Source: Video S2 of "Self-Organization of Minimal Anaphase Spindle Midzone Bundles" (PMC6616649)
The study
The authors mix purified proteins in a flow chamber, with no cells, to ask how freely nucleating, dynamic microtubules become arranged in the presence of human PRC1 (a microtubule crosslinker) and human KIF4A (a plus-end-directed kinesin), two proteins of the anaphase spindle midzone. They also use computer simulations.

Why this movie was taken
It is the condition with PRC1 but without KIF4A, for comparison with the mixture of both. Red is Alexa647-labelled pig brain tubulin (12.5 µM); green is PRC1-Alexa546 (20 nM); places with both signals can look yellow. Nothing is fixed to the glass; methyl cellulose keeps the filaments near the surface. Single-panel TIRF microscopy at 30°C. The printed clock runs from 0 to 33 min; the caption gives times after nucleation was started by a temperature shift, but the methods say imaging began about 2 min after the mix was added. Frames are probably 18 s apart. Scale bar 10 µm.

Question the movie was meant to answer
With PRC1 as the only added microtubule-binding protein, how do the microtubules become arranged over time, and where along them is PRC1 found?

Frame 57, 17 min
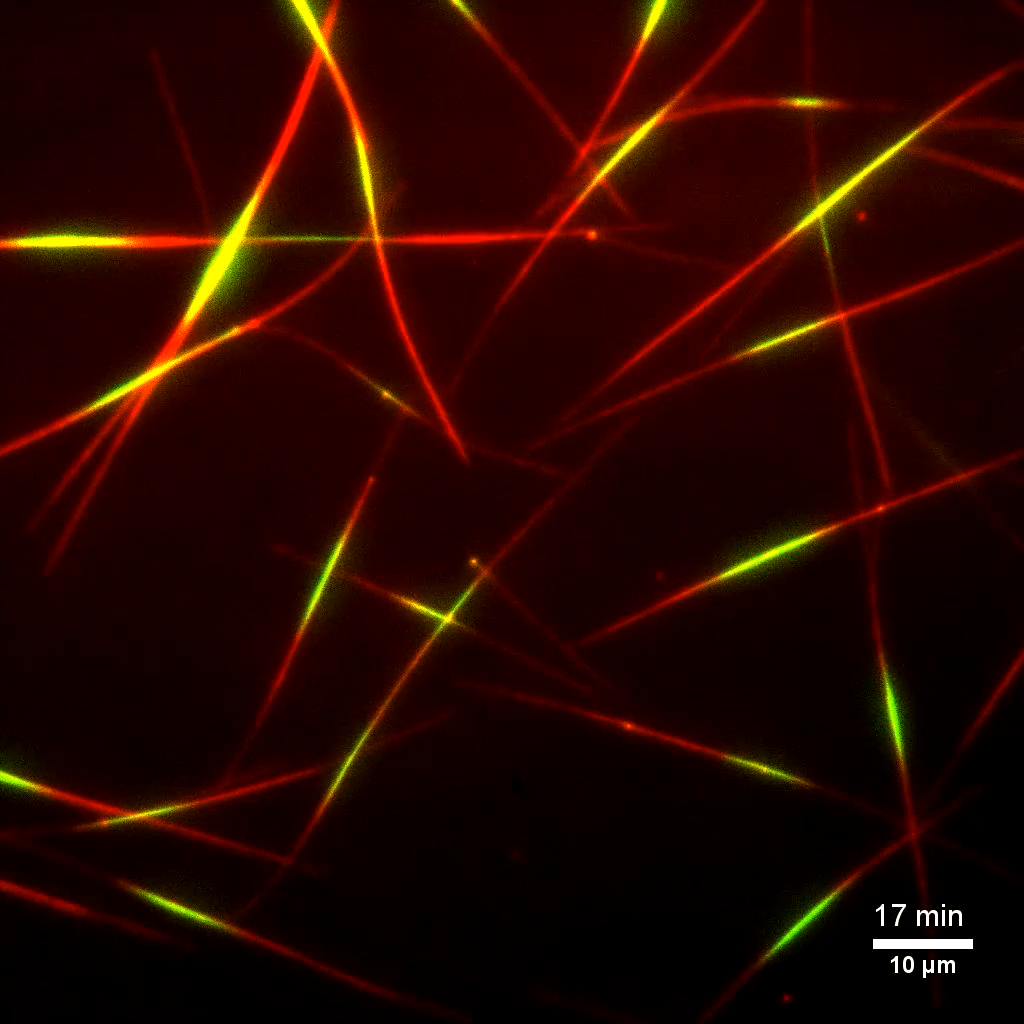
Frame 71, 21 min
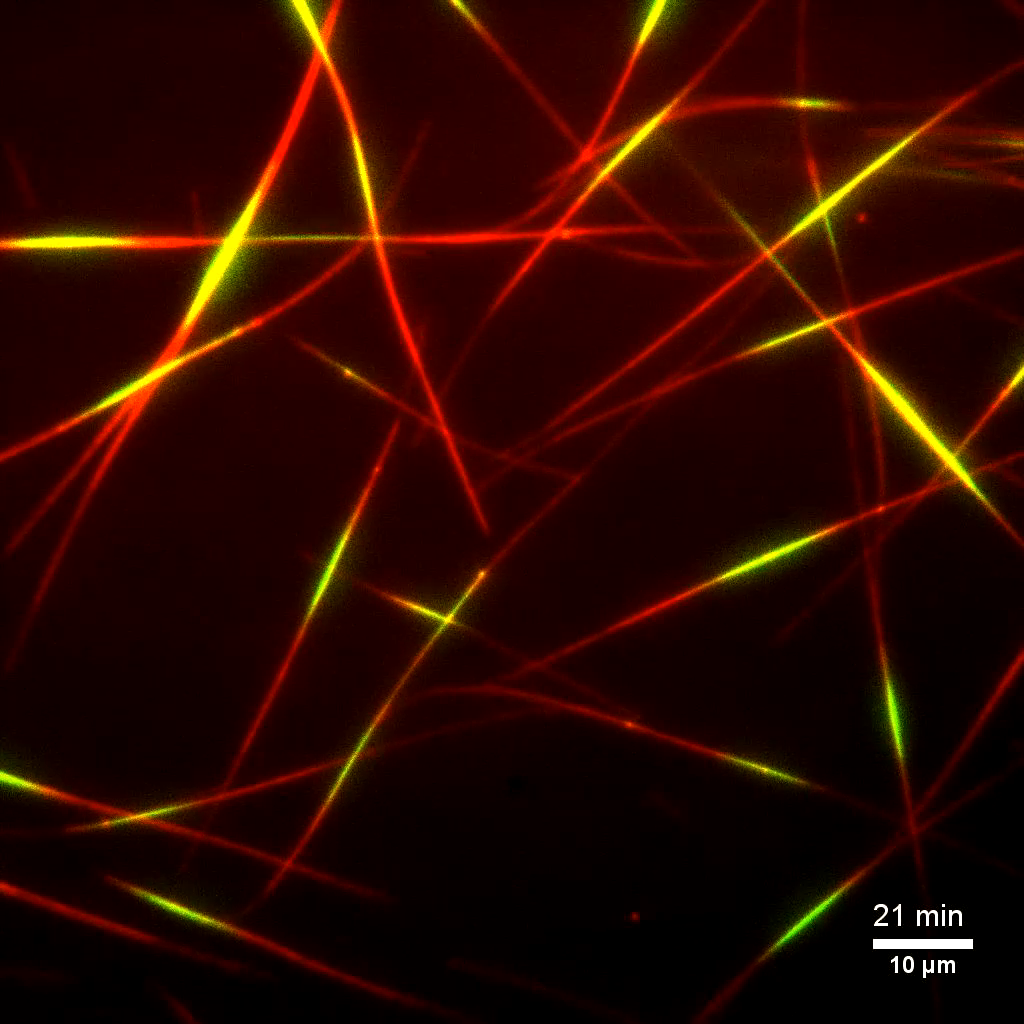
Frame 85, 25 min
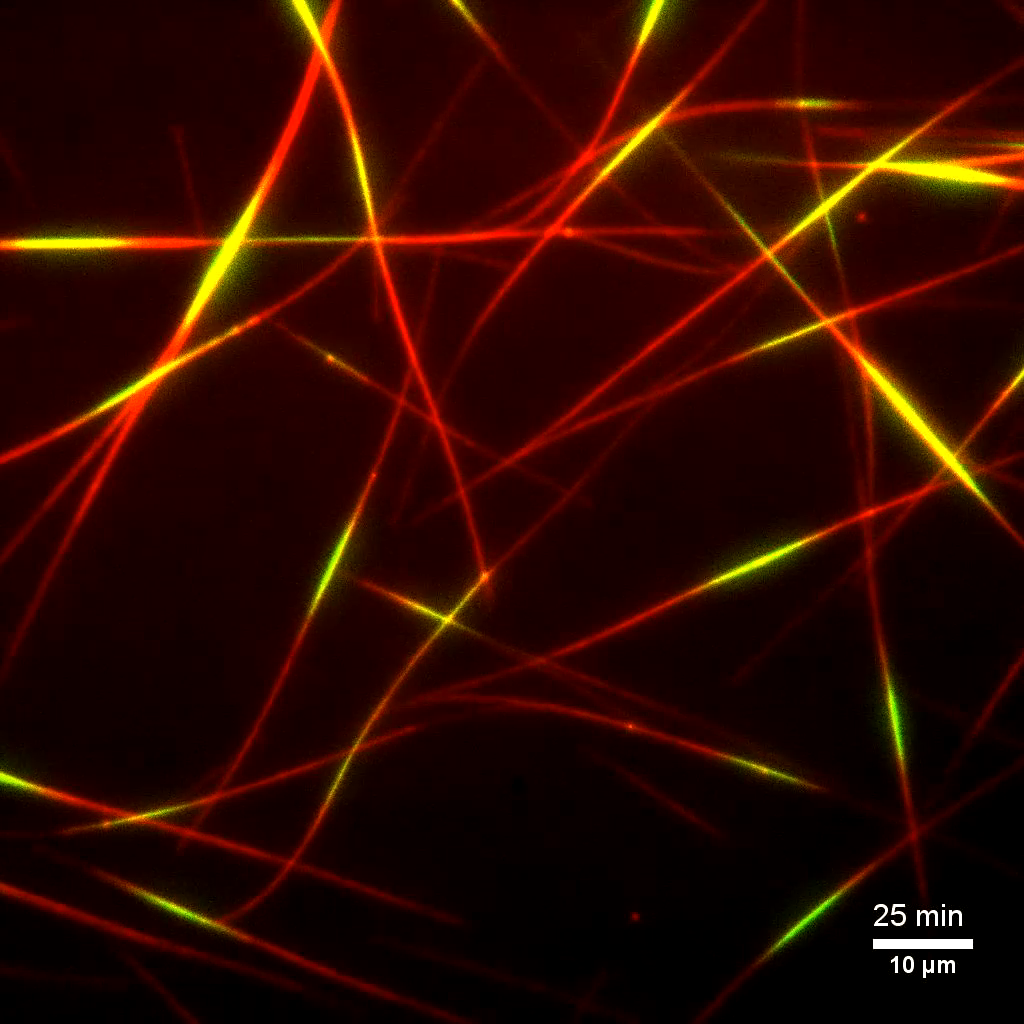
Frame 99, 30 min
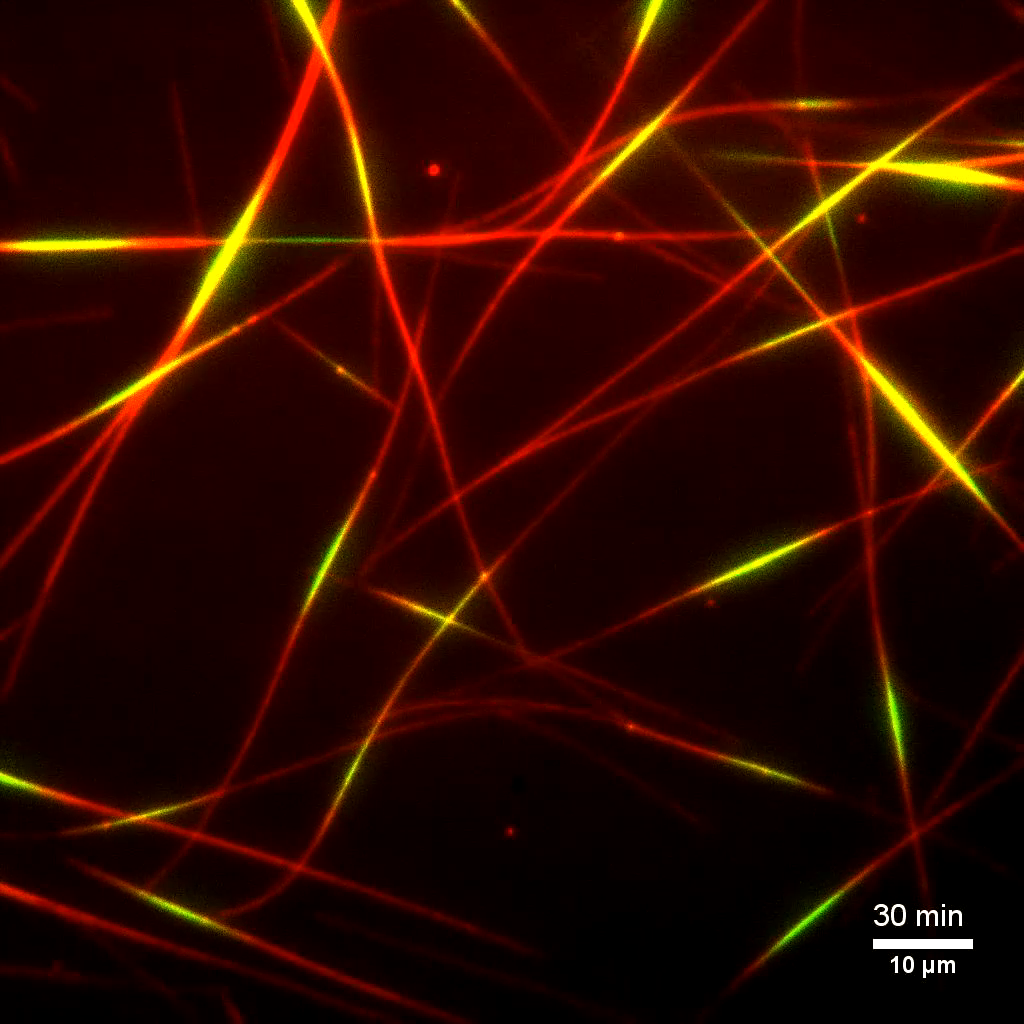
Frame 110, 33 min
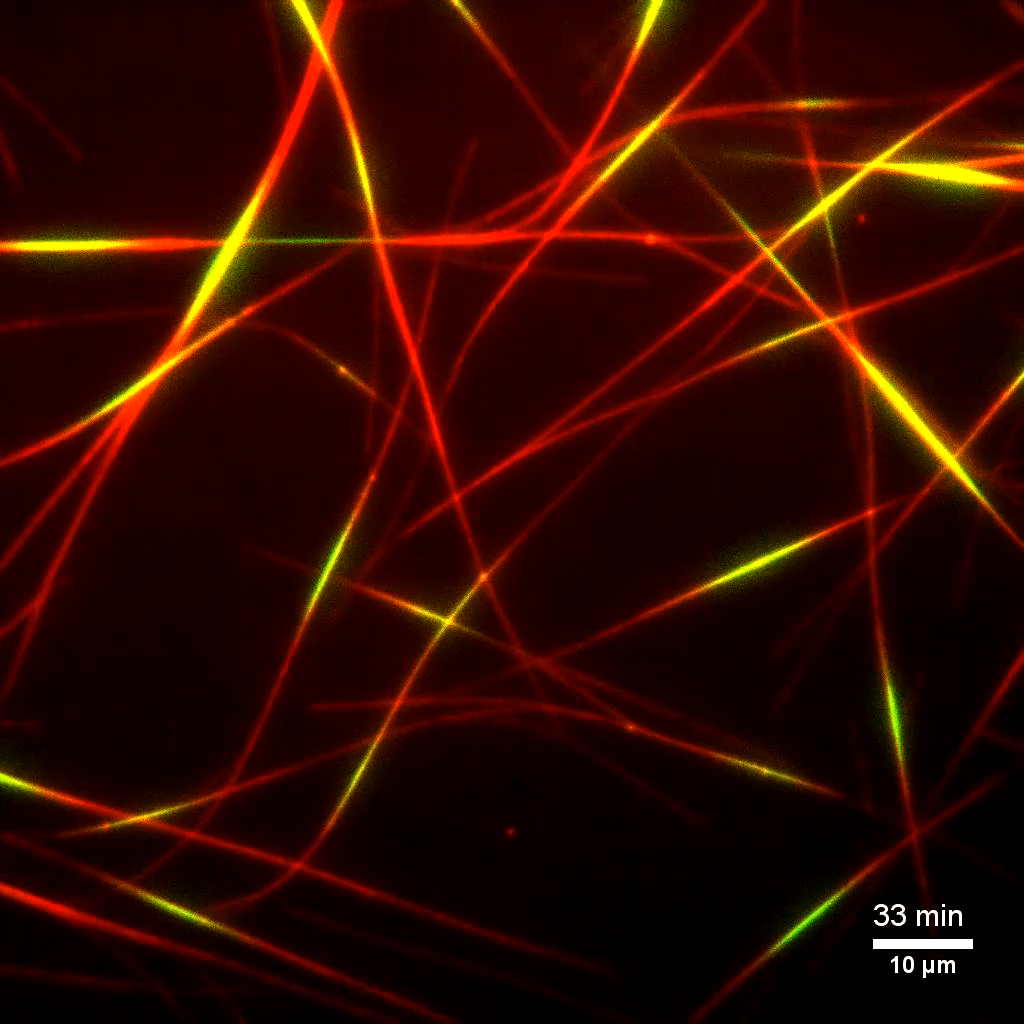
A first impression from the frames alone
A tubulin speck travels several micrometres along an arm with no motor added. Frames: the speck sits almost still near this arm from about frame 66 to 91. It then moves away from the left-edge bundle by roughly 7 µm between frames 94 and 106, about 2 µm/min by eye, and stops by frame 110. The bundles around it hardly shift. Earlier (frames 29-66) what is probably the same speck drifted several micrometres the other way. Established: without KIF4A there is no ATP-driven slider. Inference: a microtubule tip growing inside the arm may push the speck-bearing filament ahead of it, since the speed is close to arm growth. Depletion forces or polymerisation against an obstacle elsewhere could also slide it. This would mean that filaments in PRC1-poor arms slide easily, while cores stay locked. The notes do not mention it.

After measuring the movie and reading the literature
Trapped microtubule slides forward after unbending, no motor
In one event with only the linker protein PRC1 and no motor, the marked rear end of a microtubule moved back while its front was blocked and bent, sat still for about seven minutes, then slid about 8 micrometres forward from when the bend straightened, with extra microtubule material right behind it.

First, the limits. This is one fast run among six specks tracked on arms or bundles. Its cause is untested: two checks that pushing needs did not come out. The front of the filament showed no pattern moving forward, and a tip beyond the obstacle did not speed up when the rear ran. That tip may also belong to a neighbouring filament.

The run itself is real. One speck, seen in tubulin and PRC1, can be followed from about frame 22 to 110. After docking on the arm near frame 45 it retreats 3.5 µm, stays within 8 px in frames 69-91, then goes 7.8 µm outward in frames 92-105 at 2.1 µm/min, and stops. The field does not drift and four PRC1 cores shift at most 3.6 px.

What the first reader missed is that the speck is the rear end of a separate filament that drifted in, grew to the right and attached to the arm. At about frame 52 its front met another bundle; the filament bowed while the speck went backward. So the earlier "drift the other way" fits growth against an obstacle. In frames 90-92 the slope recovered, and the run began in those frames. The timing is seen; that straightening released the filament is inferred.

Extra tubulin appears behind the speck and nowhere ahead of it; its edge moves with the speck, stops with it and remains. PRC1 rises too. The mean speed equals PRC1-only arm growth in Fig. 2D, and the authors infer plus ends outward. Growing tips pushing the filament is therefore my leading reading, at just under even odds. Against it, tips measured here grow at 1.4-1.9 µm/min, and three frames reach 59 nm/s. A pull at the front or a joint slide of arm filaments remains open.

"Arms slide easily, cores stay locked" is too wide. Cores hold (4 of 4), but three of five other specks barely move, one creeps 4 µm in 26 min and one is unclear.

No other movie lacks KIF4A. Fig. S1D shows this field only to 20 min, before the run; Fig. 3D shows sliding only with KIF4A and far slower. I found no report of it in what I read. Among papers opened, the source is nearest, followed by PMC6200392. Pushing and buckling by growing microtubules is well known, so this is a neat single example, not a principle. Sparse speckles and raw, unsaturated images would separate push from pull.

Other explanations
1. Pull from the front by PRC1 zippering or crowding (0.15% methyl cellulose) onto right-hand bundles: fits the fast stretch and the stop; does not by itself predict the locked tubulin front behind. 0.25.
2. Arm filaments and speck slide together as a unit: fits the locked front; the cores hold and the arm to the left shows no visible loss, but 30-43% of its pixels are saturated. 0.12.
3. Elastic recoil of the bow alone: fits the onset; bow depth was about 0.5-1 µm, too little stored length for 8 µm over 4 min. 0.1.
4. Another speck, diffusion or stage drift: rejected. 0.03.
5. Contaminating motor: cannot be tested; no KIF4A was added. 0.05.

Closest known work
Nearest opened: PMC6616649 (the source): same system, speckle sliding with motor, growth without; left as new is one motor-free filament slide tied to bowing and straightening.
PMC6200392 (opened, passages): PRC1+Kif4A pairs; no entropic overlap expansion measured with the motor switched off; cites Lansky 2015 and Braun 2017. Differs: stabilised filaments, no growing tips.
PMC3578873 (opened, passages): MAP65 bundles growing in vitro; coordinated growth, close-set ends may help at obstacles; no sliding found in those passages.
PMC5802839, PMC4790857, PMC11564643 (openings only): bundle polymerisation force theory; bends from pinning and transport in cells; pushing by growing tips with motors.
That growing microtubules push and buckle at obstacles is established knowledge (from memory).

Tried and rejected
First kymograph band at the wrong height. First tracker lost the speck after frame 95; replaced. Sub-field registration gave up to 9 px apparent shift, unreliable because arms grow through it; core centroids used. Column-mass filament counts were upset by compression jumps at about frames 75, 87, 92, 105: behind the speck the total rose only about 250-350 against about 475 for one filament, so the number of followers is not established. The run's front-part tracing after frame 102 is ambiguous. Translation of the filament through the crossing: not seen. Automatic tip speeds: of eight lines only two (1.41 and 1.89 µm/min) gave steady tip positions; the filament's own 2.0 is rough because it was rotating, the rest failed. Searches for motor-free growth-driven sliding gave no direct match.

